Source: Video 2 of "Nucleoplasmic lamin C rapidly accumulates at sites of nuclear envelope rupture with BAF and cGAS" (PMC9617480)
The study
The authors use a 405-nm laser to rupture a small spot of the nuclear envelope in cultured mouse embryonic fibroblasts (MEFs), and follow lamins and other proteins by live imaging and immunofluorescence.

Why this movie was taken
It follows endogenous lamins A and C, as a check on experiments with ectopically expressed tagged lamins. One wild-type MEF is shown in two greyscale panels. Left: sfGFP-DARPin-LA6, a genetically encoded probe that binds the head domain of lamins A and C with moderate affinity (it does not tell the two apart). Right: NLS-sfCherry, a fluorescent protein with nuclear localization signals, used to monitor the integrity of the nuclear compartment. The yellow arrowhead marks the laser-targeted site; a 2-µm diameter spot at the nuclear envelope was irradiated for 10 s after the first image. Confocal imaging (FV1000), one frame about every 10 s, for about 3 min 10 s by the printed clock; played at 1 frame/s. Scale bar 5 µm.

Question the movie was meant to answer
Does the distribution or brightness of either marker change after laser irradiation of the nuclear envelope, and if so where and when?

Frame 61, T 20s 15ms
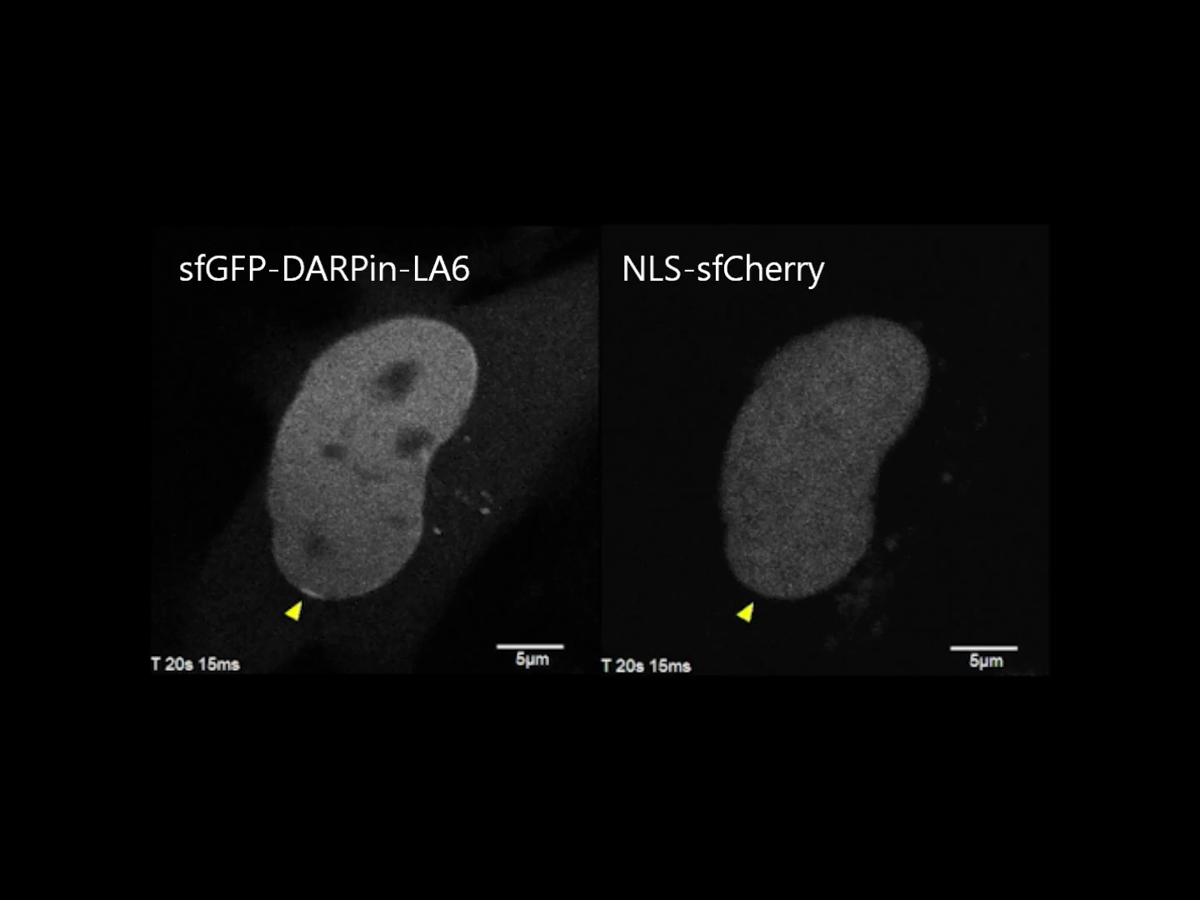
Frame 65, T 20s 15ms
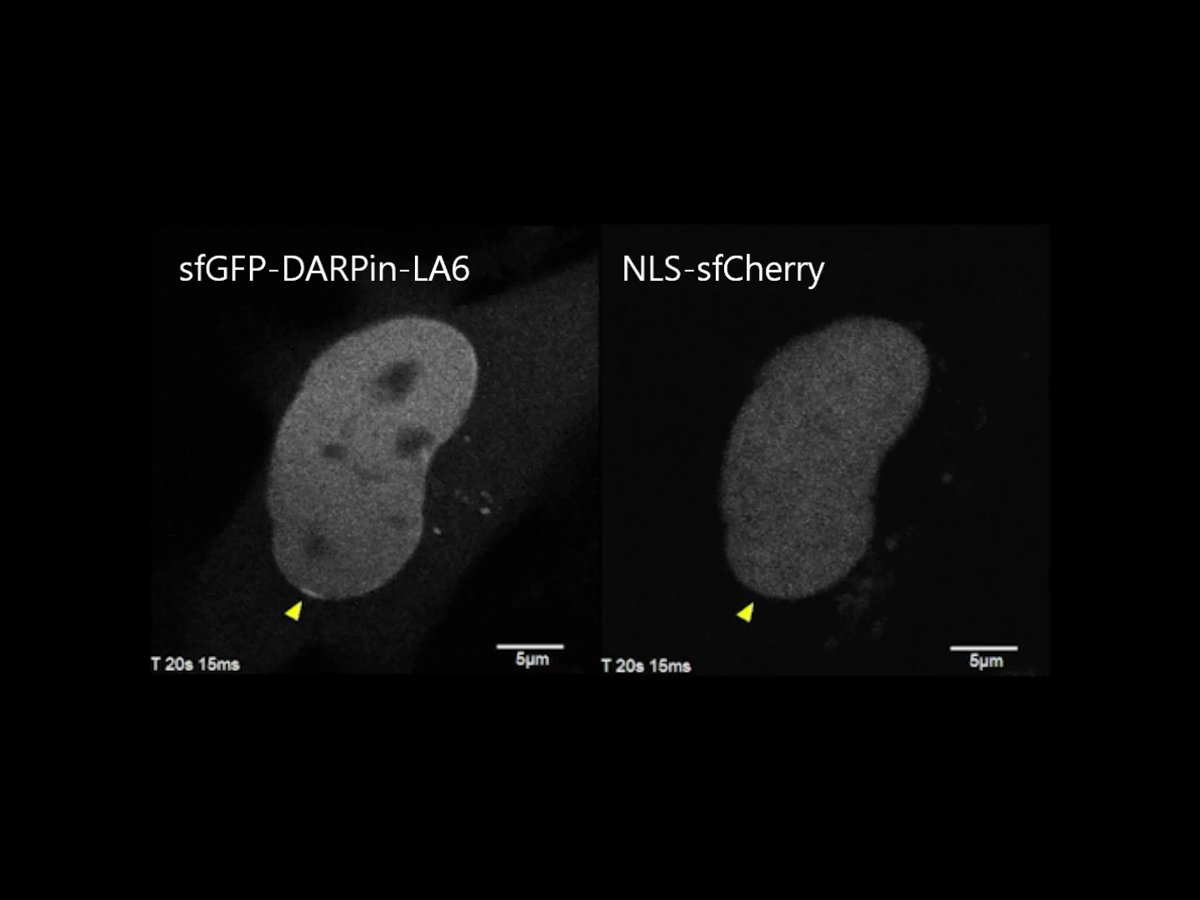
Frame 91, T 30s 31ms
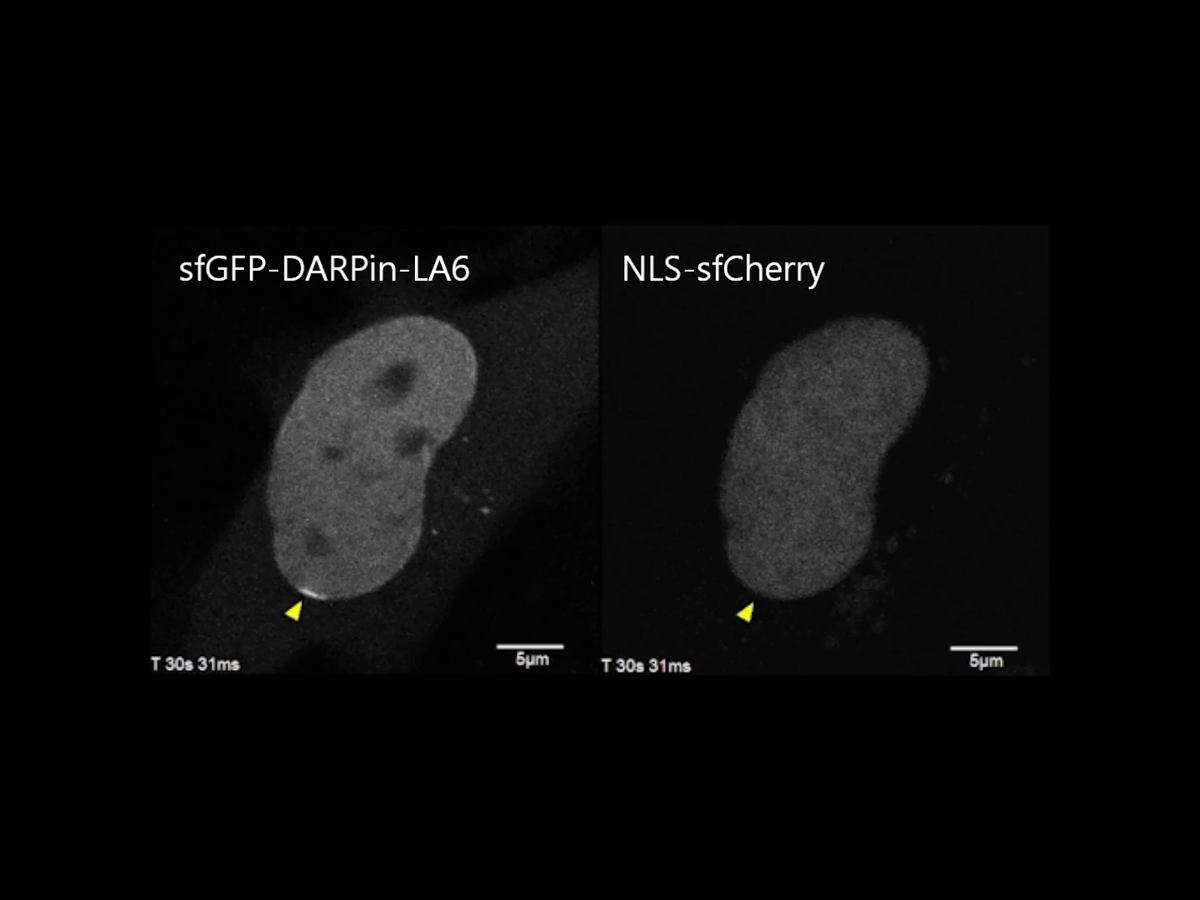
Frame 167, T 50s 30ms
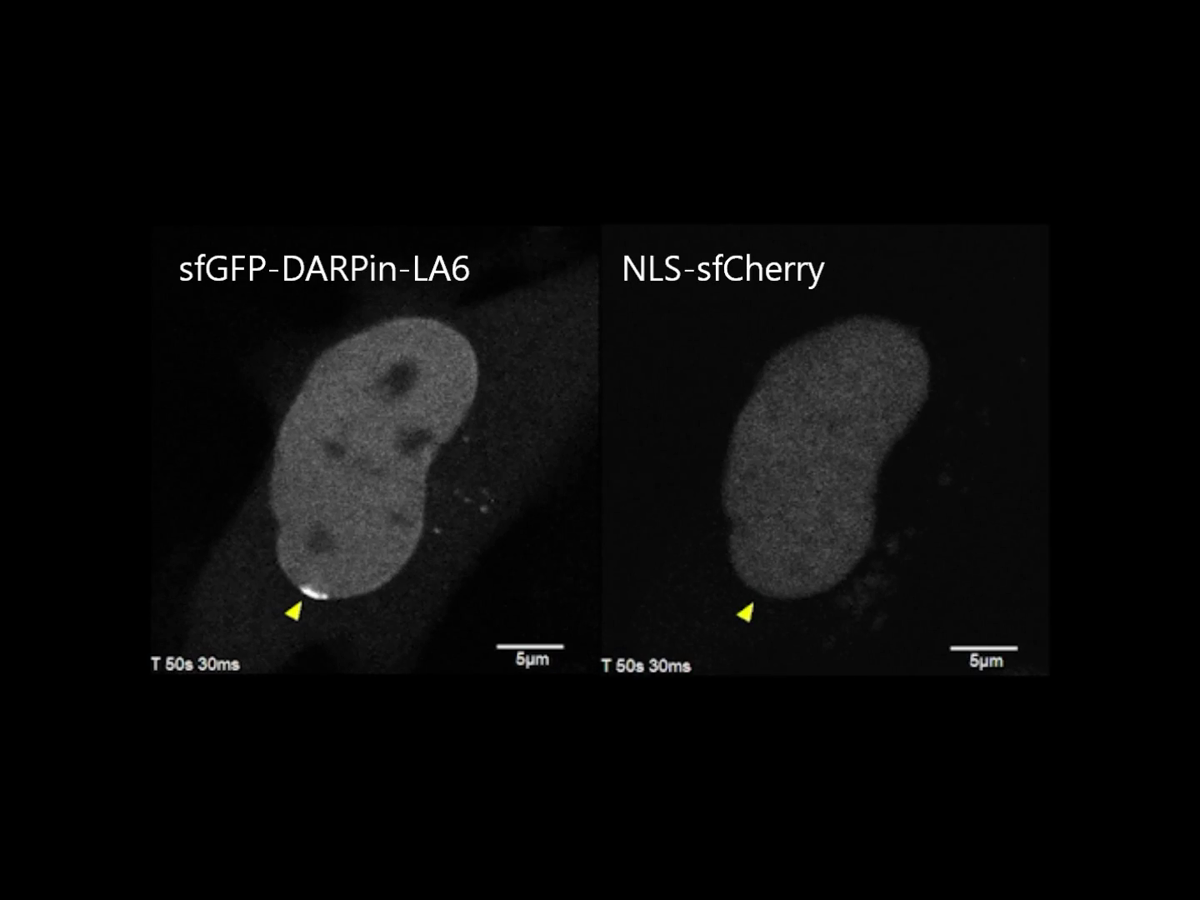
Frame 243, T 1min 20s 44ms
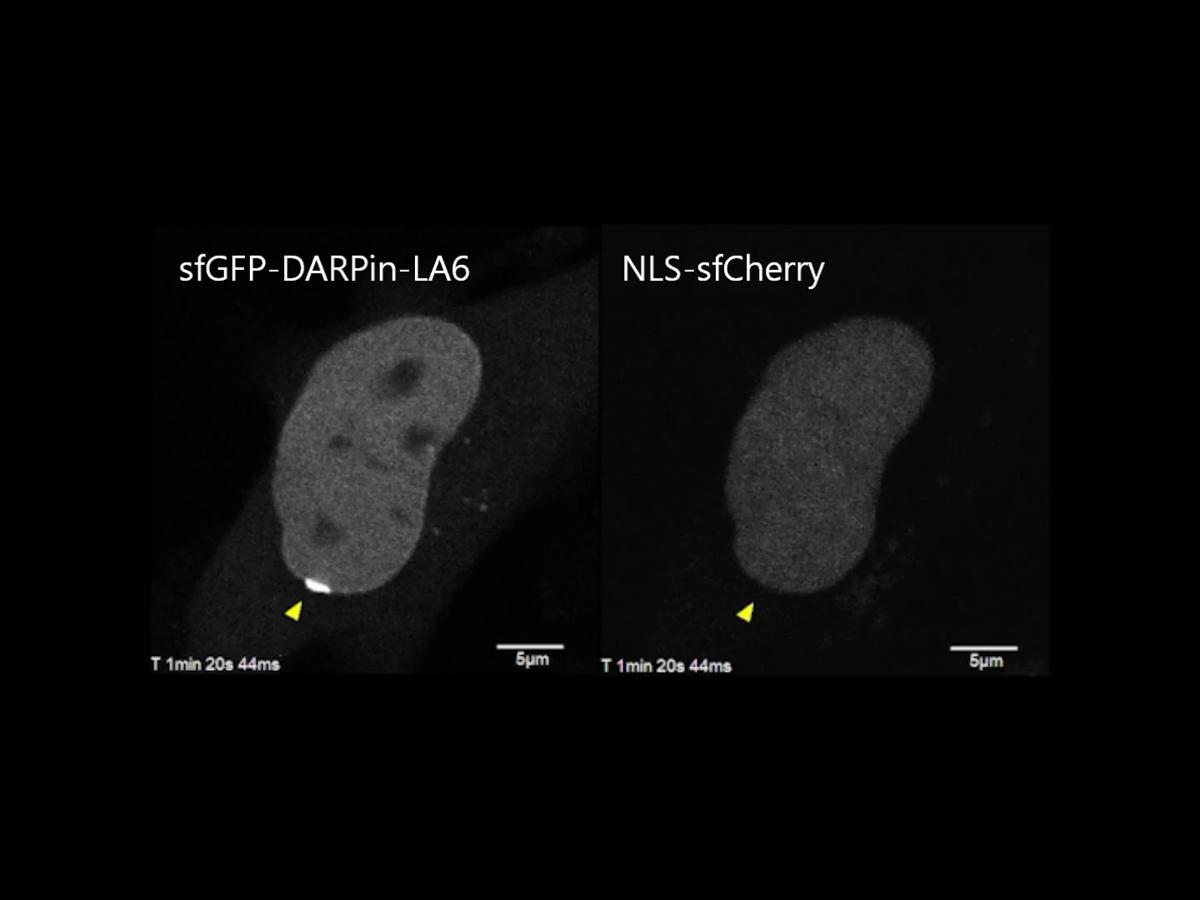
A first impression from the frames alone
Endogenous lamins A/C build a dense patch at the rupture that thickens but hardly spreads along the envelope. Seen: the rim is dark at the target at 10 s. A thin DARPin streak brighter than the neighbouring rim is present at 20 s. It becomes a saturated patch by about 1 min and persists to 3 min 10 s, staying close to the 2 µm irradiated length. NLS-sfCherry shows no matching spot, which argues against trapping of any nuclear protein or broad autofluorescence. Known: in other ruptures, cytosolic BAF binds exposed chromatin and A-type lamins are recruited through it. Inference: binding sites exist only where the envelope was opened, and mobile nucleoplasmic lamin (probably mostly lamin C) fills them within seconds. The probe cannot separate lamin A from lamin C, and newly exposed head domains could add signal.

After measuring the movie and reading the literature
Lamin A/C probe plugs a laser-made nuclear hole
By 20 to 30 seconds on the movie clock after a laser opened the nuclear envelope, a probe for lamins A and C starts a bright plug that stays close to the 2-µm laser spot in length while it brightens and looks thicker, as the source paper already reports apart from the shape measurement.

The tests that would settle what sets the patch length (spot size, hole edge, non-opening irradiation, unsaturated gain) are not in these movies, so that part stays inference.

What is seen is plain. In this one cell the target is dark at 10 s and a faint streak is visible at 20 s. Numerically that streak is marginal: its maximum is 1.26 times nucleoplasm, against 1.21 before irradiation. By 30 s the patch is secure at 2.3 times, and it persists to the end. Nuclear sfCherry leaks away and makes no spot, so this is no general trap.

The shape claim holds here from about 40-50 s. At a fixed threshold the length goes from 2.14 to 2.42 µm while the thickness goes from 0.48 to 1.13 µm. Before that, the bright core does lengthen, doubling between 30 and 50 s. A third of the patch is clipped, so the thickness is not a true size, and one plane cannot separate deposition from protrusion or tilt.

The patch forms in 4 of 4 laser movies with the nucleoplasmic pool intact, and in Video 3 after compression. It is absent in Video 4, where the pool was bleached first. Thickness outgrows length in 3 of 4 measured movies. Video 1 barely thickens, and Video 5 lengthens to 3.5 µm at a nucleus-relative threshold.

The first reader's inference about cause is right, but the evidence is the authors'. They plot this accumulation in 20 cells (Fig. 2 D) and lose it with lamin C, not lamin A, knockdown (Fig. 2 F). It depends on BAF and the Ig-fold (Fig. 5) and on the mobile pool (Fig. 4). Against a strict lamin C-only view, highly expressed lamin A also accumulates modestly, and BAF-depleted cells keep a weak rim signal. Sears and Roux reported the same mechanism, with bleached envelope persisting beside the lamin patch.

What is left as new is a set of length and thickness numbers. Figures 1, 3 and S1, fixed or mechanical versions of the assay, were read only as text or legends, with no calls left to view them. The finding is real and well explained, and it is a central result of its own paper, so novelty is low.

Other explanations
1. Autofluorescence or trapping of any nuclear protein: about 0.02. Against: no sfCherry spot, no patch with low mEmerald-LA, LB1 or LB2, after shLC or pool bleaching.
2. Unmasking of lamin head domains as the main cause: about 0.05. Against: tagged lamin C makes a patch (V1) and needs its mobile pool. A small contribution to DARPin brightness is untested.
3. Clipping and blur as the main source of the apparent thickening: about 0.25. For: a third of the patch is clipped. Against: at threshold 110 thickness grew 0.65 µm but length 0.28 µm, so blur common to both axes could explain less than half.
4. Folding, chromatin protrusion or tilt of the patch in one optical plane as a contributor to thickness: about 0.35. For: the paper describes a plaque, then a DNA protrusion; the pole moves. Not separable here.
5. Laser bleaching or damage footprint, rather than the membrane hole, sets the length: about 0.35. Both share one spot, so these movies cannot tell them apart. V3, with no laser, still forms patches, but at several foci.

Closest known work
Nearest: PMC9617480, the source (opened): same probe, movie, timing and mechanism. Left as new: only the length-against-thickness numbers.
PMC8909658, Sears and Roux 2022 (opened): tagged lamin A and C, not lamin B1, enrich rapidly at laser ruptures from a mobile nucleoplasmic pool, through BAF and the Ig-fold. Bleached envelope persists on both sides of the lamin A accumulation, outside the cGAS-defined rupture, which already implies confinement. Differs: human BJ-5ta cells, tagged lamins, longer times; lamin A accumulates there readily.
PMC11645434, 2024 (passages): same DARPin and laser; says the patch within 3 min represents endogenous lamin C only. No shape measurement in the passages returned.
PMC9458464, 2022 (passages): lamin A/C accumulates at ruptures, leaving a 'scar'; BAF A12T blocks recruitment. Different cells.
Search hits not opened: PMC11123513, PMC11811190.

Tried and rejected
First patch measurement missed the pole. The second picked up the yellow arrowhead at 0, 20 and partly 30 s; repeated with the overlay masked. Registration for the kymograph returned almost zero shift although the nucleus moves, so inward against outward growth was dropped. A repeat of drift registration and of the sfCherry mapping stopped on a software error, so the sfCherry result rests on a check and viewing. Nucleus-relative thresholds exaggerate growth in V5, whose nucleoplasm is dim; both kinds are reported. The numerical claim of a streak at 20 s was weakened: its maximum is barely above the pre-irradiation ratio.

